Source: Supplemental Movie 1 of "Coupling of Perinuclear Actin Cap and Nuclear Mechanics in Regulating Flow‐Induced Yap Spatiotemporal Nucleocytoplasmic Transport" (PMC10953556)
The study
The authors culture primary human umbilical vein endothelial cells (HUVECs) in a microfluidic vascular chip, expose them to unidirectional or oscillatory flow, and study how flow shear stress acts on the cytoskeleton, the nucleus and the location of the transcription factor YAP.

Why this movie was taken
It is part of the basic check of the flow system. HUVECs were seeded at about 500 cells per square mm on a fibronectin-coated PDMS membrane. The images are greyscale transmitted light, apparently phase contrast, with no fluorescent marker mentioned; single panel, one field. A printed arrow labelled "Unidirectional flow" points towards the top of the image. The printed clock runs from 0 to 1160 min; the interval is not stated. Scale bar 100 µm. The paper uses 12 and 4 dyne per square cm for unidirectional flow; which one applies here is not stated.

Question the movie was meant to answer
How do the cells of the monolayer, their density and their contacts with each other behave during long exposure to unidirectional flow?

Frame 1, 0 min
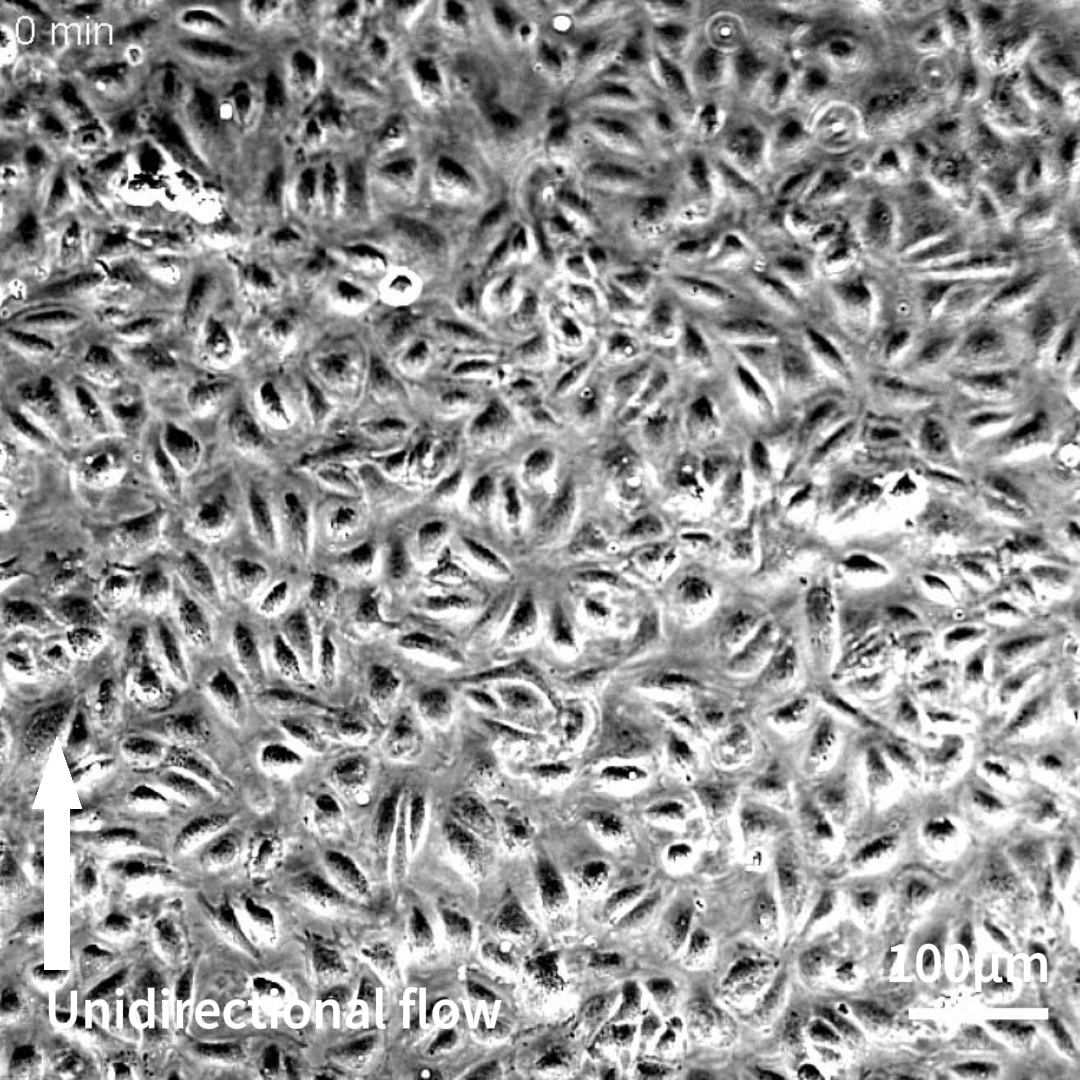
These HUVECs form a single endothelial sheet on fibronectin, the layer that in a vein lines the vessel and separates blood from tissue. Each cell grips the matrix through integrins and its neighbours through VE-cadherin junctions coupled to actin. From other work, VE-cadherin, PECAM-1 and VEGF receptors act together at the contacts to sense shear, and sustained unidirectional flow can lead endothelial cells to remodel actin, elongate and align, often over many hours. The experiment asks whether this sheet keeps its density and contacts while flow drags on its upper surface in one direction.

At the start the monolayer is essentially confluent: cell bodies lie close together, joined by thin grey lamellae, with no clear open gap. Phase contrast picks out the thick region around each nucleus but not the junctions, so close packing suggests contact without proving a sealed barrier. The cells are polygonal to short and spindle-shaped, and neighbours share an axis only in small patches, some lying across the flow, so the sheet has no common alignment yet. A few round, bright cells could be dividing or detaching; one frame cannot tell. The larger bright clumps are probably piled-up or dying cells.

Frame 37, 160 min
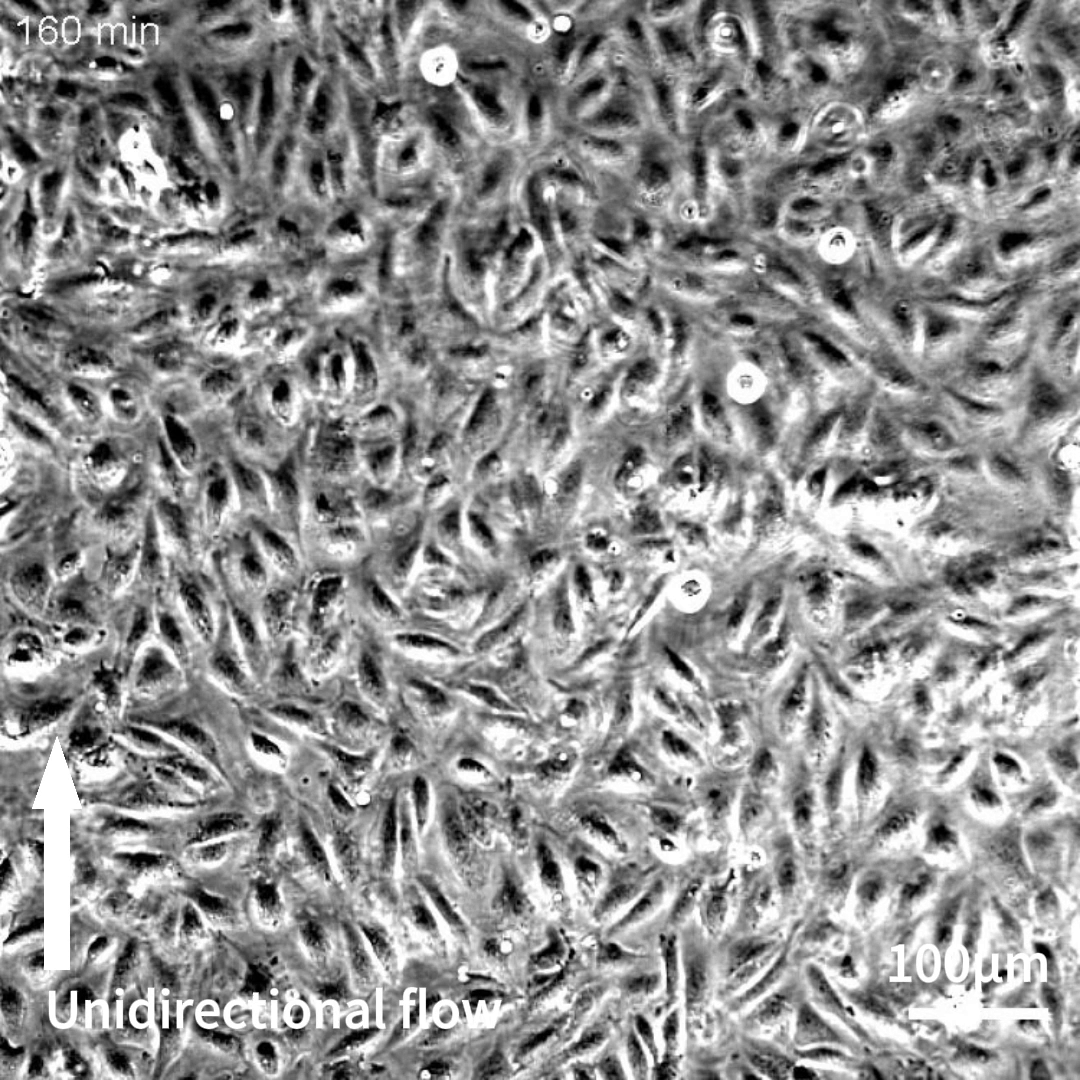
Some endothelial cells are probably entering mitosis while the sheet stays closed and starts to creep downstream. Four cells have rounded up brightly by 160 min. One, just downstream of the elongated clump on the right, was a spread spindle at 80 min, contracted by 120 and fully round in place at 160. Another, just upstream of that clump, keeps a thin process, probably a retraction fibre, toward its neighbour. In mitosis, cells loosen integrin adhesions and stiffen the actin cortex, which fits the small dark structures inside, possibly chromosomes. Rounding before detachment is the alternative, but none has been swept downstream.

The bright round cell at 0 min has been replaced by 40 min by what looks like a close pair of spread cells, suggesting division.

From 40 min the layer as a whole shifts downstream at about 2 µm/h while neighbours trade places, so the cells are migrating with the flow rather than merely jostling. Thin lamella covers a broad area beside the clump, where few cell bodies lie. Cell axes, which leaned slightly across the flow at the start, have lost that bias: about 38% of local axes now lie within 30° of flow, against 28% at 0 min and 33% expected by chance. The turn has begun, but axes still vary between patches.

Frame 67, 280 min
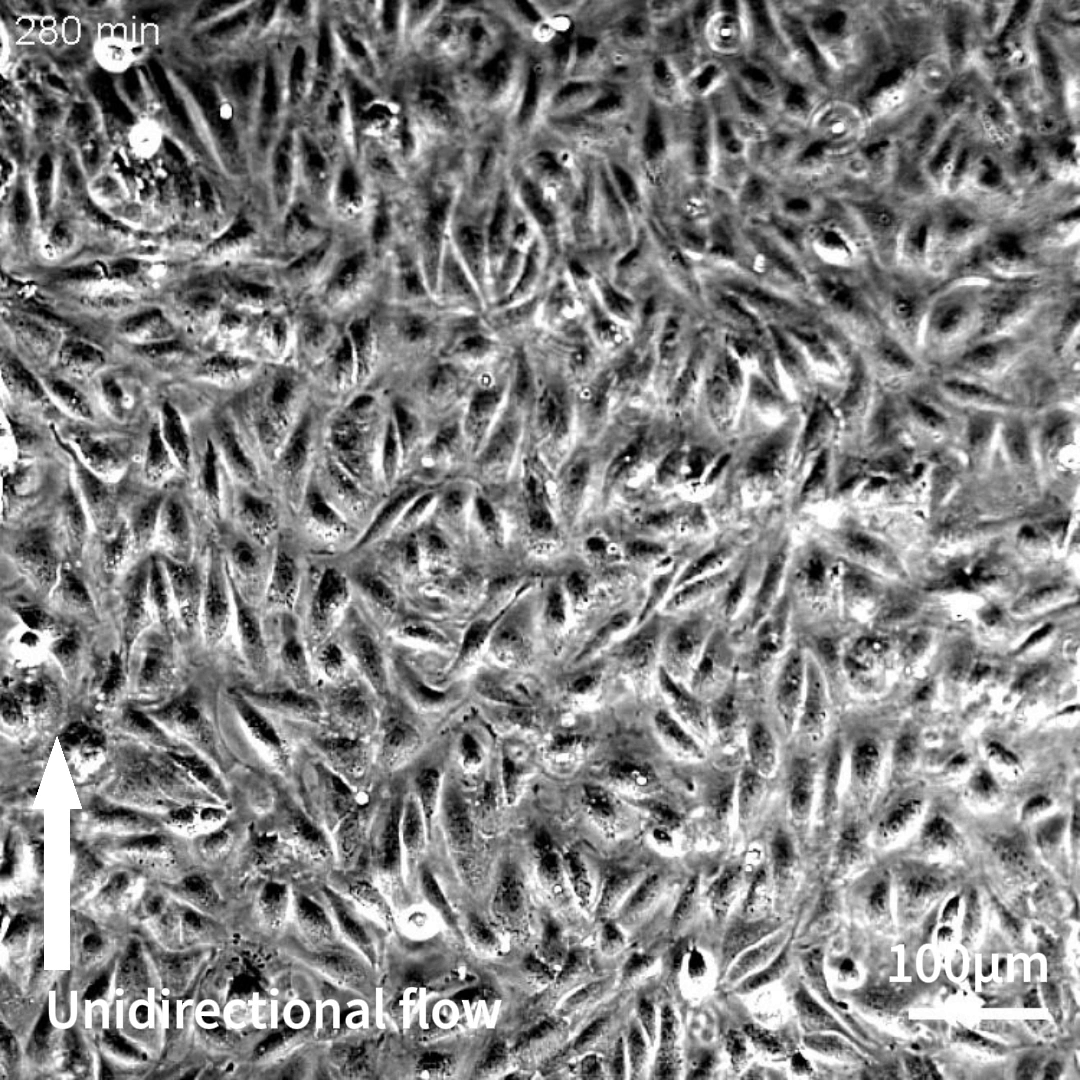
The endothelial cells are completing mitosis and returning to the sheet under flow, though not every rounded cell shows daughters, and the layer now has a measurable lean toward the flow axis. The round cell with the thin process gives way by 200 min to two close, spreading cells, which become side-by-side spindles by 280. The one farthest downstream also leaves two small bodies by 200. Below the first, on the upstream side, a spread cell at 200 min becomes a bright doublet at 240, probably in cytokinesis, and flattened cells occupy the site by 280.

The other two differ. The cell just downstream of the elongated clump stays round through 200 and 240 min and is gone by 280 with no clear pair in its place, so a slow mitosis or loss of that cell are both possible. The fourth respreads slowly as a single bright-edged oval.

As mitosis ends, daughters typically relax the cortex and rebuild integrin adhesions, which would let them resist shear and rejoin their neighbours. No lasting gap appears, but phase contrast cannot show whether VE-cadherin junctions stayed sealed. New round cells suggest proliferation continues. Net downstream migration reaches about 3 µm/h, and about 45% of local axes lie within 30° of flow, unevenly between patches, so shear is probably starting to bias the whole sheet.

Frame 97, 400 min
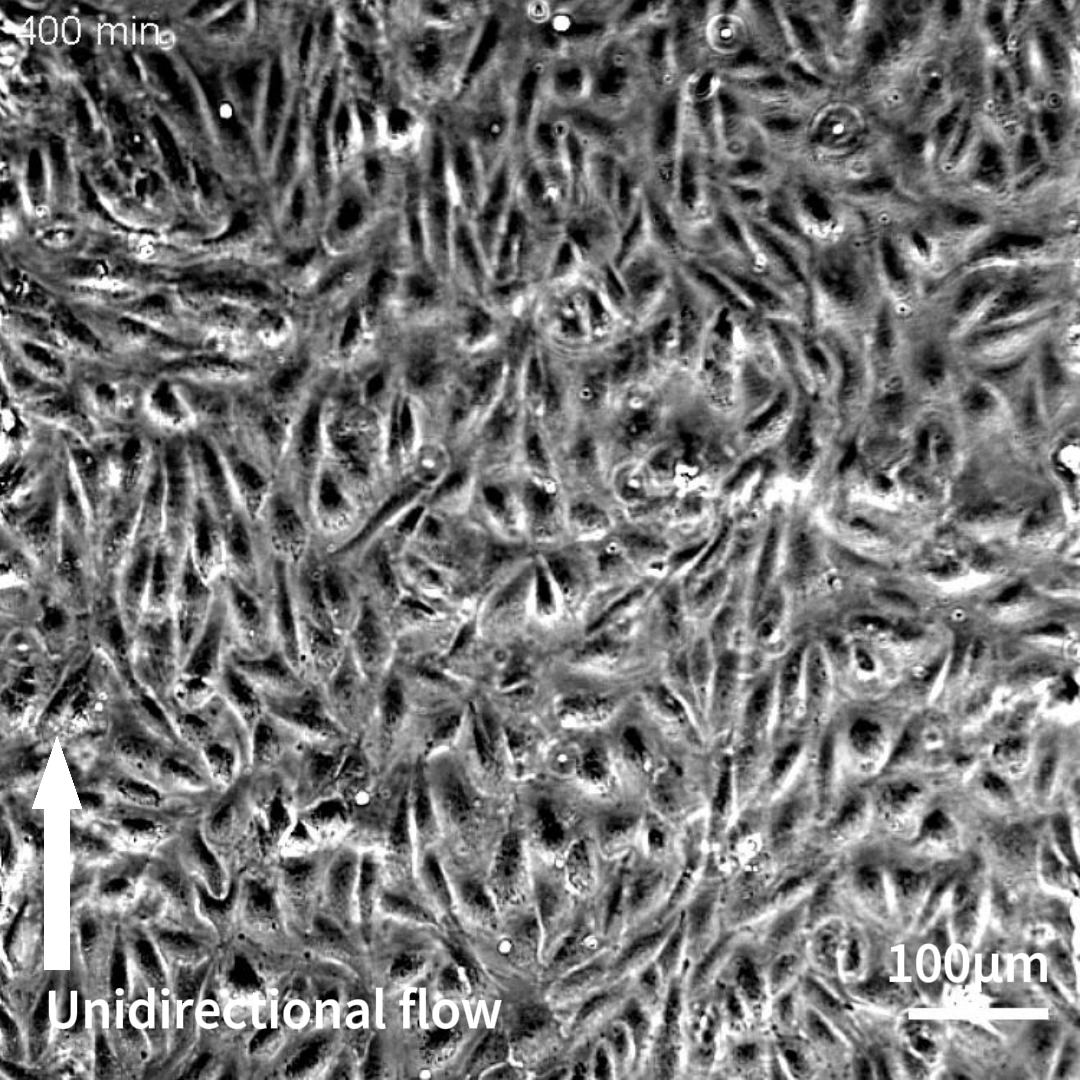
The HUVECs keep cycling through probable mitosis while the closed sheet moves and turns with the flow. Two neighbouring cells that were spread at 280 min are round by 320. By 360 one has become two close, flattened bodies with a boundary between them, lying along the axis of the mother cell; the other takes until 400 to give a similar pair. A third cell nearby rounds between 320 and 360 and gives way to two spreading, bright-edged cells by 400. This quick rounding and respreading in place fits division better than shear-driven detachment. By contrast, a bright round body in the downstream-left clump persists from 280 to 360 and is gone by 400 with little but debris left, more like clearance of a dead or loose cell. Few fully round cells remain at 400, but such a short lull does not show that contact inhibition or shear has stopped the cycle.

The sheet now migrates downstream at about 5 µm/h, and one cell has a curved, hooked end, probably a trailing edge. About half of local axes lie within 30° of flow. Downstream-centre and left-centre groups are the most flow-parallel, whereas the downstream-left group still lies across the flow and the right side is mixed. Local crowding and neighbour contacts probably still contribute to orientation.

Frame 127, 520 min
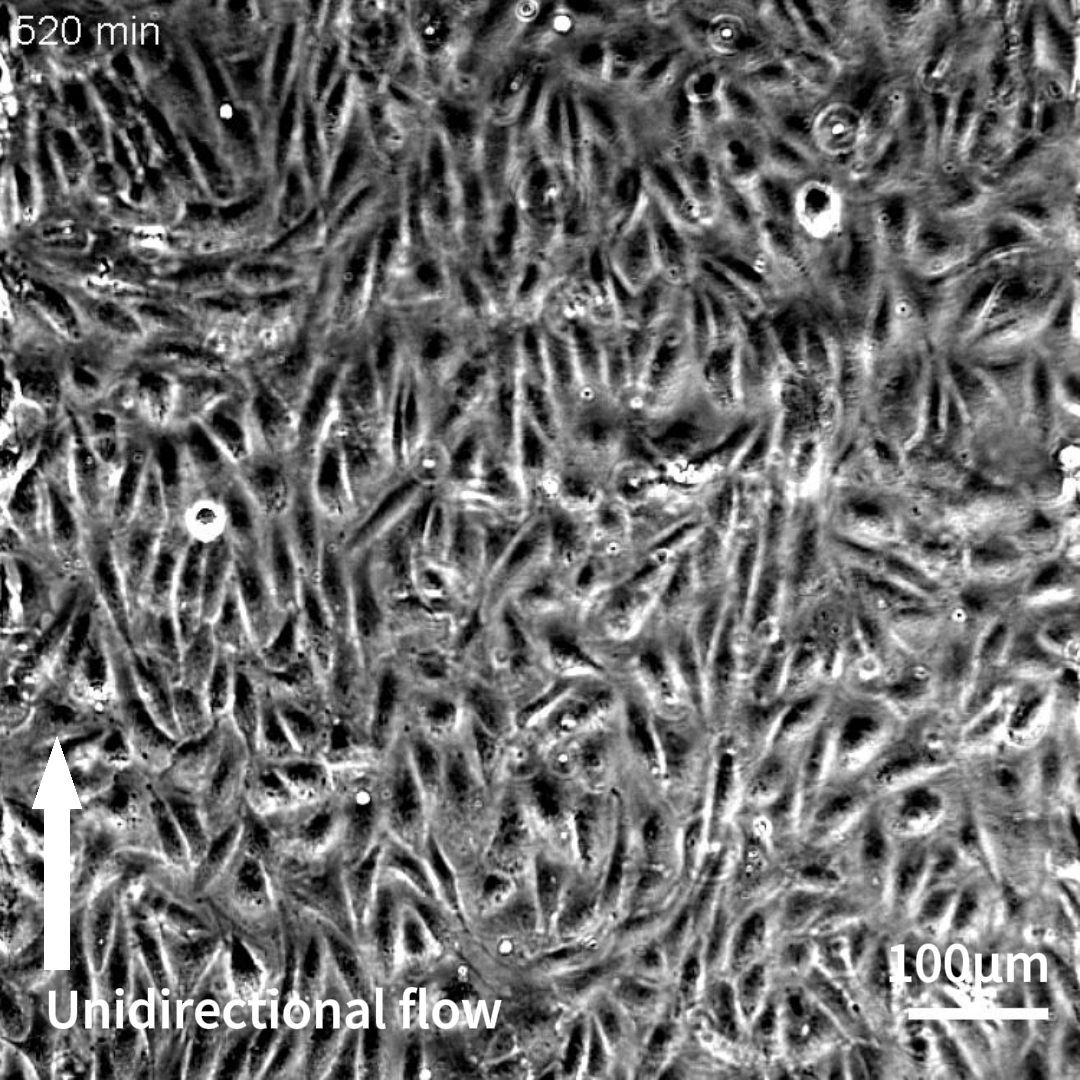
The endothelial sheet is still dividing while it migrates and aligns with the flow, so the lull in rounding at 400 min was only temporary. A cell in the middle of the sheet narrows at 400, is round by 440 min, and by 480 flattened, oblique cell bodies occupy its site. Two more cells, in separate patches, are round by 520; the one on the left was still spread but narrowing at 480. Their outcome is unknown, but the earlier pattern makes mitosis likelier than detachment.

The hooked cell end is gone by 440, consistent with a trailing edge being retracted in a layer that keeps moving downstream at about 5.5 µm/h. Nearby, cells that were heaped and probably overlapping through 480 lie flatter by 520, perhaps because neighbours shifted and made room. The layer thus seems to absorb local crowding by movement without opening a lasting gap.

Alignment has risen through the interval, with about 57% of local axes now within 30° of flow. The gain is strongest at left-centre and downstream-centre, while the downstream-left group still lies across the flow and the right side stays mixed. Shear therefore biases the whole sheet, but neighbour packing probably sets how fast each patch follows.

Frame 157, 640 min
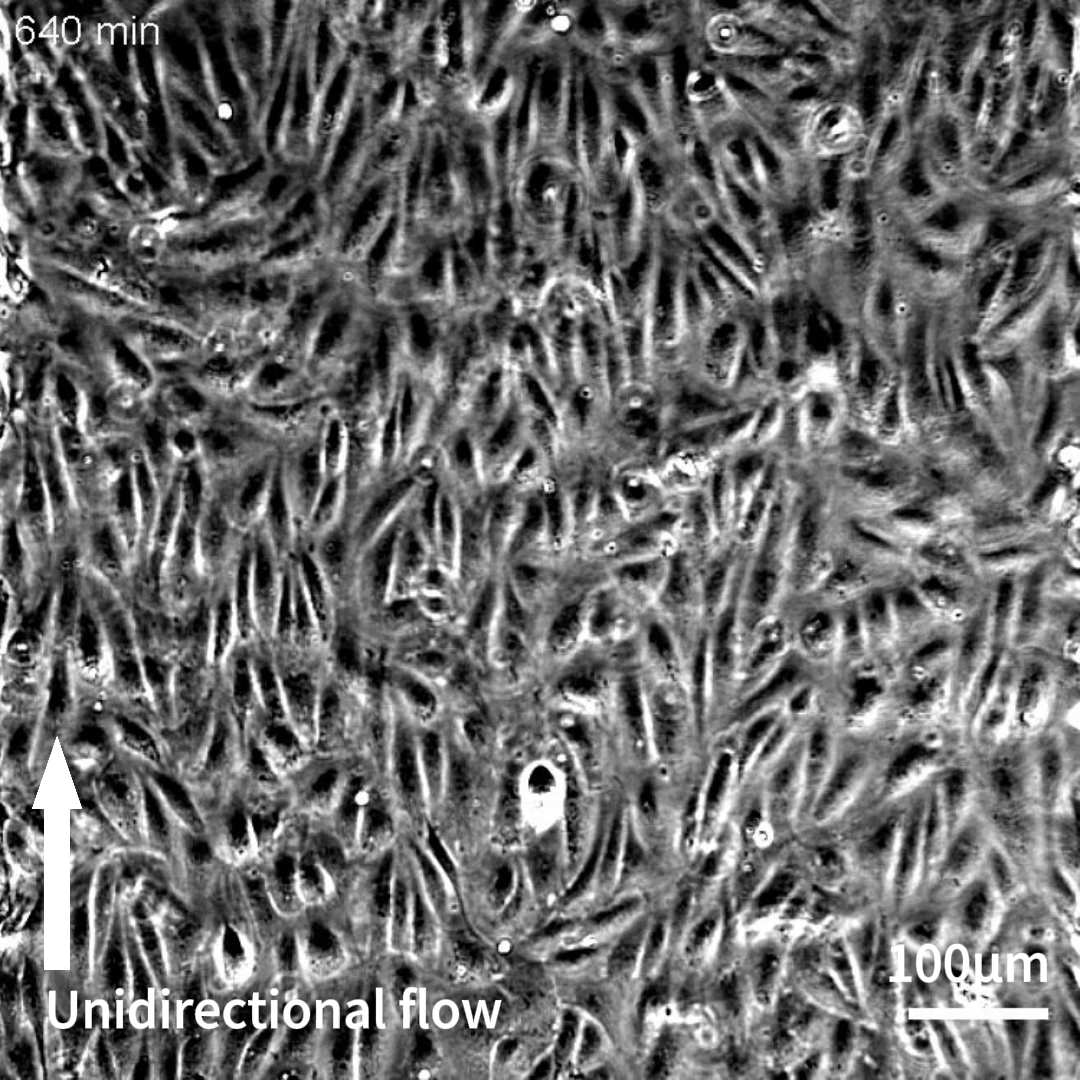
The HUVECs keep dividing in place, and their daughters rejoin a sheet that stays closed and goes on aligning as it migrates downstream. Both cells that were round at 520 min have become flattened pairs by 560, one pair stacked along the flow and the other side by side across it, which favours mitosis. By then three others have rounded: one left of centre, one near the middle and one to the right, on the upstream side. By 600 all three are pairs of small, close bodies with a bright boundary between them, probably completing cytokinesis, and each pair lies along the long axis its mother had at 520: along the flow for the first two, oblique for the third. Flattened cells occupy all three sites by 640, when a new bright, round cell appears in the upstream centre. Because rounding can come and go within 40 min, some divisions have probably been missed.

Flow-parallel spindles now form broader groups at left-centre and downstream-centre, and about 63% of local axes lie within 30° of flow, perhaps as actin remodelling and neighbour contacts reinforce a shared axis. The downstream-left group and a patch on the right still lie across the flow; the right patch has even turned back crosswise since 440 min. Continued division shows that crowding and shear have not stopped the cycle, although net density cannot be read from divisions alone.

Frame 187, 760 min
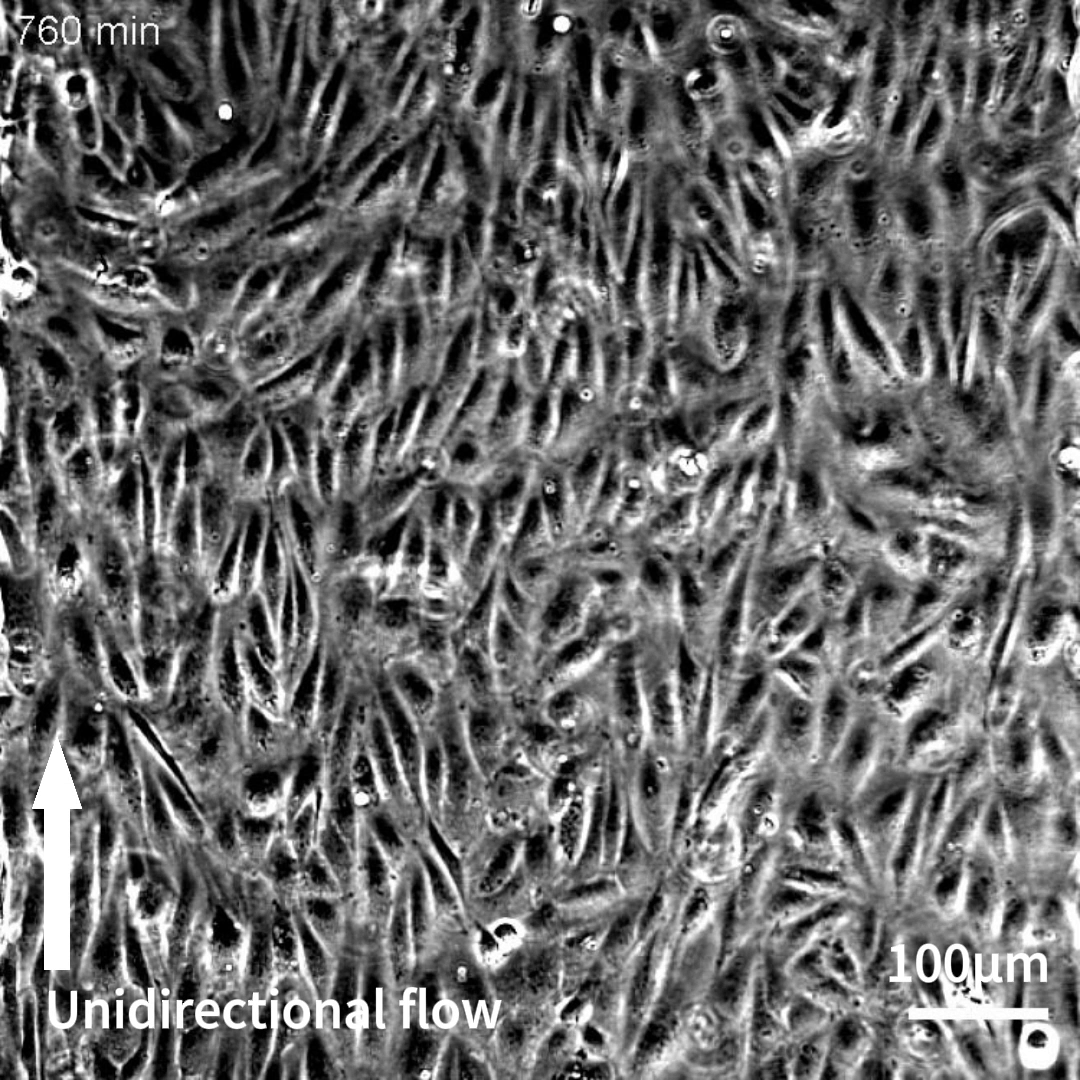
The HUVECs keep dividing within a closed sheet that is still aligning and moving downstream at about 5 µm/h. The upstream-centre cell that was round at 640 min has flattened by 680. By then another has contracted to its left; it is a bright doublet along the flow axis at 720 and merges into the layer by 760, which fits cytokinesis and respreading within about 80 min. At the far downstream edge, right of centre, a cell lying across the flow at 680 becomes two touching round bodies at 720, set along its own long axis rather than the flow, and has flattened by 760. A cell near the middle of the upstream part is narrow and bright at 720 and looks like a pair of small contracted bodies by 760, so it has probably divided too. One cell at the far upstream right is newly round and could be entering mitosis.

On the right, a heaped group resolves into flow-parallel spindles, and a long, thin cell comes to border the patch of cells lying across the flow. That patch persists, so reorientation may be proceeding from its edges as neighbours exchange. The downstream-left group also turns oblique at its inner border, while its core stays crosswise. Shear and shared neighbour polarity could both drive this.

